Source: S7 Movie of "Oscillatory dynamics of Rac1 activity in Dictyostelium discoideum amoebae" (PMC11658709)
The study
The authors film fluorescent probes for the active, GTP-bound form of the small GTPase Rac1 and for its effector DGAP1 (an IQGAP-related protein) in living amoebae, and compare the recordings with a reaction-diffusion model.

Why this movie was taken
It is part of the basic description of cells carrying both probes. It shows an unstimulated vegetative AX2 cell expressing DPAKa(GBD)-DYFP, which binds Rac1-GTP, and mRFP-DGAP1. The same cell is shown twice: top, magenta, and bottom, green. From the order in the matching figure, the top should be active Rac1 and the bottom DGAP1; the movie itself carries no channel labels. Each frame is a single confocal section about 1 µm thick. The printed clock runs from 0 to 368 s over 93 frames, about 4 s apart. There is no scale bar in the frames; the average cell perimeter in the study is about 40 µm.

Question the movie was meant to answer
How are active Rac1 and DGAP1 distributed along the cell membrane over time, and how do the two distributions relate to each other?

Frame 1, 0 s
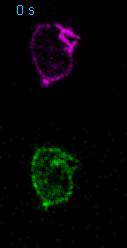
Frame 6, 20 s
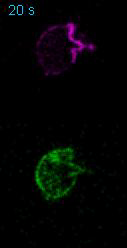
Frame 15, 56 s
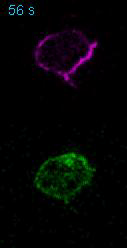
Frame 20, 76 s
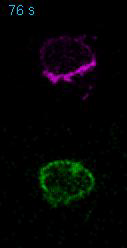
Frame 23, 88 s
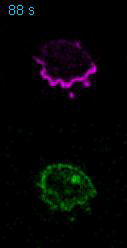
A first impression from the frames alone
The Rac1-GTP front and the opposing DGAP1 arc circle an uncued cell in one sense for about 1.8 turns without reversing. Seen: the active Rac1 domain passes every side of the cell in the same order in both circuits, and DGAP1 occupies the opposite cortex each time. The sense survives a bipolar phase (32-64 s) and a front split (132-144 s). Established: excitable or bistable GTPase circuits with a conserved pool can support travelling waves. Inference: a symmetric circuit could reverse at each split, so a lasting asymmetry, such as refractory cortex behind the front, slow DGAP1/cortexillin recovery or a fixed cell asymmetry, may hold the direction. One cell cannot separate memory from chance.

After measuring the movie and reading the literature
Active Rac1 front circles amoeba clockwise, as published
In this one amoeba a patch of active Rac1 travels round the edge in one direction for about one and two-thirds turns, with its partner DGAP1 roughly opposite, which is the rotating pattern the source paper already shows with this same movie and models.

The tests that a direction memory needs were not possible: counts of rotation sense and reversals in many cells, optogenetic activation beside the front, and persistence in dgap1- or cortexillin-null cells. What follows is one double-labelled cell, plus one single-labelled cell for comparison.

In that cell (1 of 1) the observation holds. The active Rac1 domain moves clockwise on screen by 602 degrees in 368 s, or 1.67 turns, with no backward excursion above 4 degrees after light smoothing. DGAP1 moves 656 degrees in the same sense, about 150 degrees away, so roughly rather than exactly opposite. The two profiles are negatively correlated in every frame, mean -0.60. Earlier, over-large masks gave a noisier Rac1 track, with a 103-degree backward excursion and weaker or absent anti-correlation; DGAP1 turned steadily even there. No repeated frames or saturation explain the pattern.

Of the other movies, the published rotating monopole (S1) also turns clockwise, 3.65 turns net, but with an unresolved stretch at about 433-495 s where phase runs back by 227 degrees while the signal spreads round the edge. Net Rac1 rotation is absent in 3 of 3 non-rotating movies, S3, S8 and S9. In the S8 dipole, DGAP1's one-lobed phase drifts 1.49 turns with reversals, a measure ill suited to two lobes.

The finding is not new. This movie is the paper's own example of rotation with both probes, and Fig 2A draws the clockwise arrows and opposing DGAP1 arc. The paper counts 12 such cells with a period of 200 +/- 50 s; this cell takes about 220 s. Its 29 ordered double-labelled cells supplied 53 periods, about 1.8 each, so under two turns is ordinary. Fig 8 shows one-way rotation over about 800 s. Rotating cell shape with a 2.5-3.5 min period was known by 2008. Only this cell's turn count is left as new.

The proposed cause is partly supported. A one-way wave needs a front unlike its back, and the paper's model supplies that without imposed pre-pattern. These data require no further asymmetry, but they do not test the mechanism. DGAP1 is unlikely to be essential for rotation, because DGAP1/GAPA knock-outs rotate, though their persistence was not reported. Both rotating monopoles measured (2 of 2) are clockwise, which chance gives half the time; Fig 7B shows a cell changing from clockwise to counterclockwise. Rigid spinning is disfavoured, weakly, by an internal spot that moved 68 degrees, also clockwise, while the front moved about 185.

I score it as confirmed, published and of low further interest.

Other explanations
1) Fixed cell asymmetry or handedness sets the sense. For: 2 of 2 measured rotating monopoles (S7, S1) are clockwise; by chance two cells agree half the time. Against: Fig 7B shows one cell switching from clockwise to counterclockwise, and the model does so too. About 0.04.
2) Slow DGAP1/cortexillin recovery is needed to hold the sense. For: DGAP1 sits roughly opposite and moves with the front. Against: rotations persist in DGAP1/GAPA knock-outs. Untested: direction persistence there; cortexillin was not imaged. About 0.03.
3) Rigid rotation of the cell, or drift. For: the internal spot also moves clockwise. Against: it moves 68 deg while the front moves about 185 deg. The spot is a mobile marker, so not decisive. About 0.02.
4) Segmentation or channel artefact. For: the Rac1 track depends on mask quality. Against: both panels agree in a check, DGAP1 agrees under both masks, and the same code gives no net Rac1 rotation in S3 and S9. About 0.01.

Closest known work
PMC11658709 (opened; source, nearest): same movie, same rotation and opposition, longer one-way rotation (Fig 8), a reversal (Fig 7B) and a model. Left as new: only the turn count for this one cell.
PMC2581918 (opened by search words): Maeda et al. 2008, vegetative and starved Dictyostelium show rotation and oscillation of cell shape with periods of 2.5-3.5 min, patterns lasting of the order of 10-20 min; it scores shape and F-actin, not Rac1/DGAP1.
PMC6203803, PMC6799977, PMC6432713, PMC11079865 (not opened; abstracts only): PIP3/PTEN mutual exclusion, relaxation-oscillator waves, excitable Ras and PIP3 waves; related systems, not the same proteins.

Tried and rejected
Triangle-threshold masks and angular-bin averaging gave false Rac1 jumps, weak or positive correlations and an apparent S1 reversal. Stills contradicted that reversal; the masks were too large, so segmentation was rebuilt. A backward stretch in S1 at about 433-495 s (up to 227 deg) remains; m=1 strength is weak there (0.14-0.31) and stills show signal round most of the edge. I call it unresolved, neither a clear reversal nor clean rotation. S1 mask area also dropped to 769 px at its minimum, so some S1 frames are poorly segmented. Rigid spin was tested by an internal spot, whose identity is lost after about 176 s. No surrogate test of persistence was made: under two turns in one cell cannot estimate a reversal rate.

